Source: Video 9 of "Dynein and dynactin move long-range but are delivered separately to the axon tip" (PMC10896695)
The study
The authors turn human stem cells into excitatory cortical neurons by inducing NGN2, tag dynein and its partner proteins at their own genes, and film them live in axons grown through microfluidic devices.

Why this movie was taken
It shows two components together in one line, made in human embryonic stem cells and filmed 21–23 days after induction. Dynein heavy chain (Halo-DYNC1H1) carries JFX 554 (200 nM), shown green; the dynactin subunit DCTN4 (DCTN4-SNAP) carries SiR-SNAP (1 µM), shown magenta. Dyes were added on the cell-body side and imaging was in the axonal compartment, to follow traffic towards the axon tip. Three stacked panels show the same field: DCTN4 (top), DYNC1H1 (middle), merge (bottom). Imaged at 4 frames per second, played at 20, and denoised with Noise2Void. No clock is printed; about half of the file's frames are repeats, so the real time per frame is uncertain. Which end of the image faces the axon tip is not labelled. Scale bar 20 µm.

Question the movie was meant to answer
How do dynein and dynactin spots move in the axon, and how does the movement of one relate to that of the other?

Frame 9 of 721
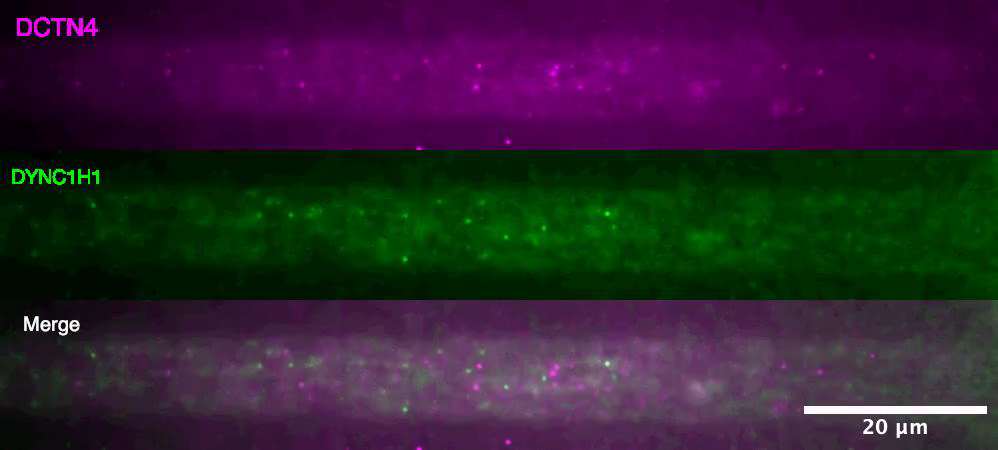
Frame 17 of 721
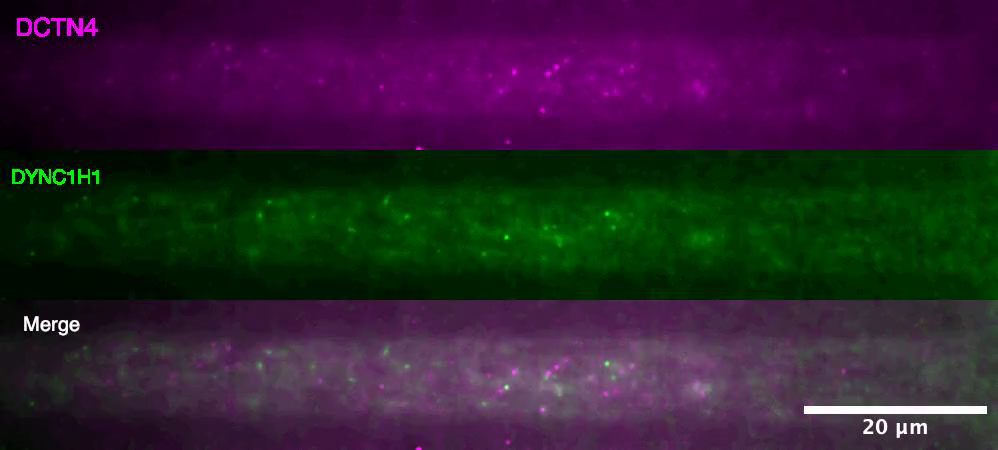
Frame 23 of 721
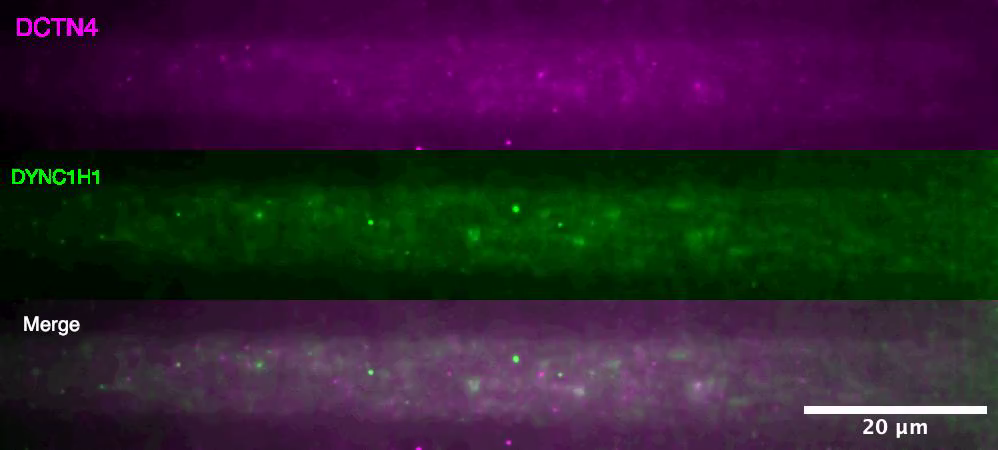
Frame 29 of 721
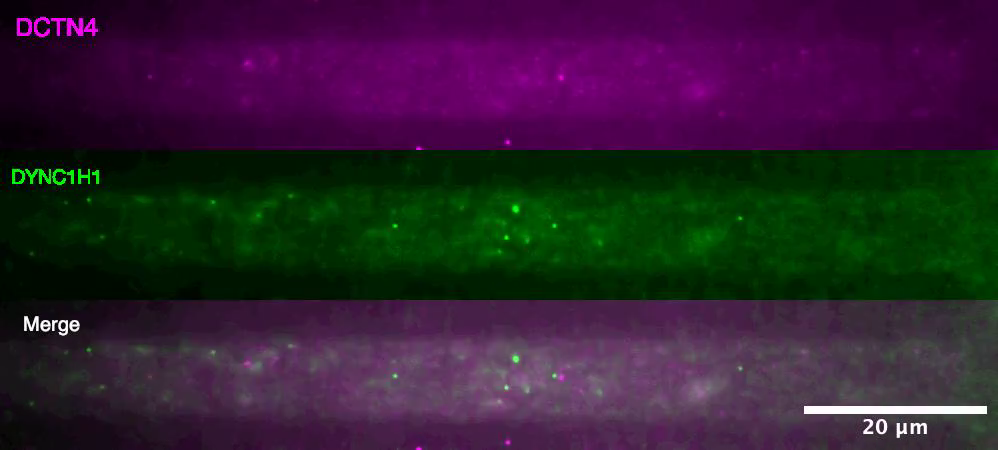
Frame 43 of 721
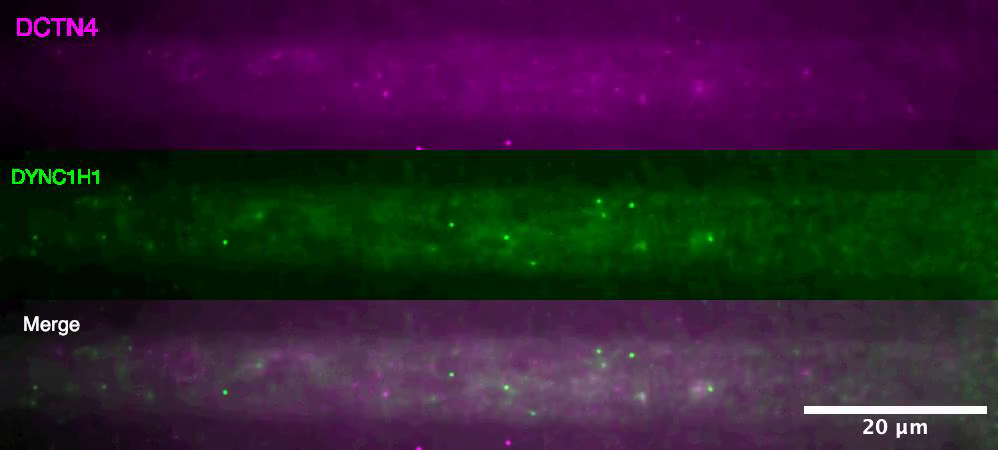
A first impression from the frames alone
One dynein site lights up again and again for over a minute and stays locked to the coverslip frame. Seen: DYNC1H1 appears at this site in close-ups 9, 17, 29, 42-43, 83, 103, 121-124, 145, 186, 206, 268, 289-293, 391, 435, 453, 515 and 525, with dark periods between (e.g. 165-179, 345-350, 474-494). Its small slow shift, about 0.2-0.3 µm, resembles the shift of the DCTN4 spot outside the bundle, so the remaining scatter may be mostly stage drift. Inference: dynein is captured repeatedly at one anchored structure, such as a microtubule end, a cortical site or a stationary organelle. The main rival is a blinking or long-lived dye stuck to the glass under the axons, which would also follow the coverslip.

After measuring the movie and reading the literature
Flickering fixed dynein spot is probably blinking dye
One spot in the dynein channel of one movie switches on and off at the same place for about two minutes, and it looks more like one stuck, blinking dye-labelled molecule than a place where dynein is captured again and again, although the deciding control was not available.

What could not be tested comes first: there is no untagged movie, no local bleaching and no faster recording of this site, so its cause is inferred. The claim covers one site in one movie.

The observation stands. A spot in the dynein channel at x=507, y=87 switches on and off through the first three quarters of the movie. It crosses a high threshold 29 times; 99% of bundle positions do so 8 times or fewer, and one other site does so 45 times. It is last clearly seen at frame 525. Its drift is about 0.12 µm, half the first reader's figure, and matches the DCTN4 spot outside the bundle. The bundle also shifts, so this does not tell glass from axon.

Repeated capture is the weaker reading. Six of eight longer episodes return to 106-117 units, while other slow or static spots span 28-126; clipping does not explain this. Many transitions are complete within one kept frame. Neighbours precede 11 of 40 switch-ons, close to the 23% baseline, though the test is weak. Real visits are visible nearby: a dynactin particle parks for about 75 file frames, and a dynein particle parks at (494,72). That dynein particle is still about 2 µm away when the site begins its longest late episode. No dynactin spot blinks with the site.

Evidence on the other side is real. Two of eight episodes, and about two thirds of lit frames, are below the plateau, and none exceeds it after frame 307. Single dyneins labelled near saturation could look equally bright. The paper's JFX 554 bleaching traces mostly step down without such blinking, the authors report no background with Halo ligands, and the other movies gave no clean fixed blinker.

The simplest account remains one immobile labelled emitter that blinks and bleaches, at about 78%. Rhodamines on glass have dark times up to hundreds of seconds, and HaloTag-TMR switches repeatedly in bacteria, though JFX650 does not. The untagged Fig. S1F kymograph shows one short broken vertical line. Stray dye and stuck Halo-dynein cannot be separated; no bright green spots lie outside the bundle.

The paper plots the site in Fig. 5D as a dashed line beside the arrowhead but does not discuss it, and spots moving under 10 µm were excluded. The practical lesson is that in this projected kymograph the fixed flicker sits beside the particle marked as carrying both proteins, and could be mistaken for part of it.

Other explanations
1. Repeated capture of single diffusing dyneins at an anchored structure: about 12%. For: many dynein spots diffuse, arrival from solution would be invisible at about 0.5 s per frame, equal brightness is possible, and dim events vary. Against: repeated position with one-frame switching, no excess of neighbours, decline to nothing after frame 525 while other dynein traffic continues, no DCTN4 partner. 
2. Visible runner docking: about 2%. The longest late episode (287-307) starts while the dynein particle is still at (494,72), about 2 µm away, and another spot at (483,87) is still separate at 289. 
3. A fixed molecule bobbing through the HILO sheet: about 7%. Would explain intermediate levels. Against: width stays 1.67-1.81 px; no common focus change was measured, so it is not excluded. 
4. Pixel, denoising or codec artefact: about 1%. It has PSF-like width and drifts by 1 px. Denoising could still distort the levels. 
Stray dye versus immobile Halo-dynein cannot be separated: 0 green detections above amplitude 50 lie in the strips outside the bundle, slightly favouring something in or on the axons.

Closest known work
PMC10821931 (opened, passages): nearest. Single rhodamines on glass blink with on and off times from tens of milliseconds to hundreds of seconds and several emissive levels. Same behaviour; differs in dye (not JFX 554), anoxic glass, no cells. 
PMC11301680 (opened, passages): HaloTag-TMR switches repeatedly between bright and dark in live bacteria, while JFX650 does not; related dye, and partly a counter-argument. 
PMC10798859 (opened, passages): about 50% of bound dyneins in HeLa stay stationary, mean residence about 0.59 s; bears on the capture rival, but the passages read report no repeatedly used site. 
PMC8154212 (not opened, abstract only): deuterated JFX dyes. 
PMC10896695 (source, opened): plots the site without comment. 
Nothing is left as new beyond the identification of this line in Fig. 5D as a fixed intermittent site.

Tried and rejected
Saturation as cause of the plateau: 2 of 39 peaks clipped. Coverslip-locking as a test: the bundle drifts too, so it does not discriminate. Runner arrival at switch-on: 11 of 40, no excess, weak test; near-coincidence at frame 287 rejected by position. My earlier statement that V2 and V8 show fixed blinkers is withdrawn: kymographs do not bear it out. A check returned nothing and was replaced by; centroids in a check were refined in a check.

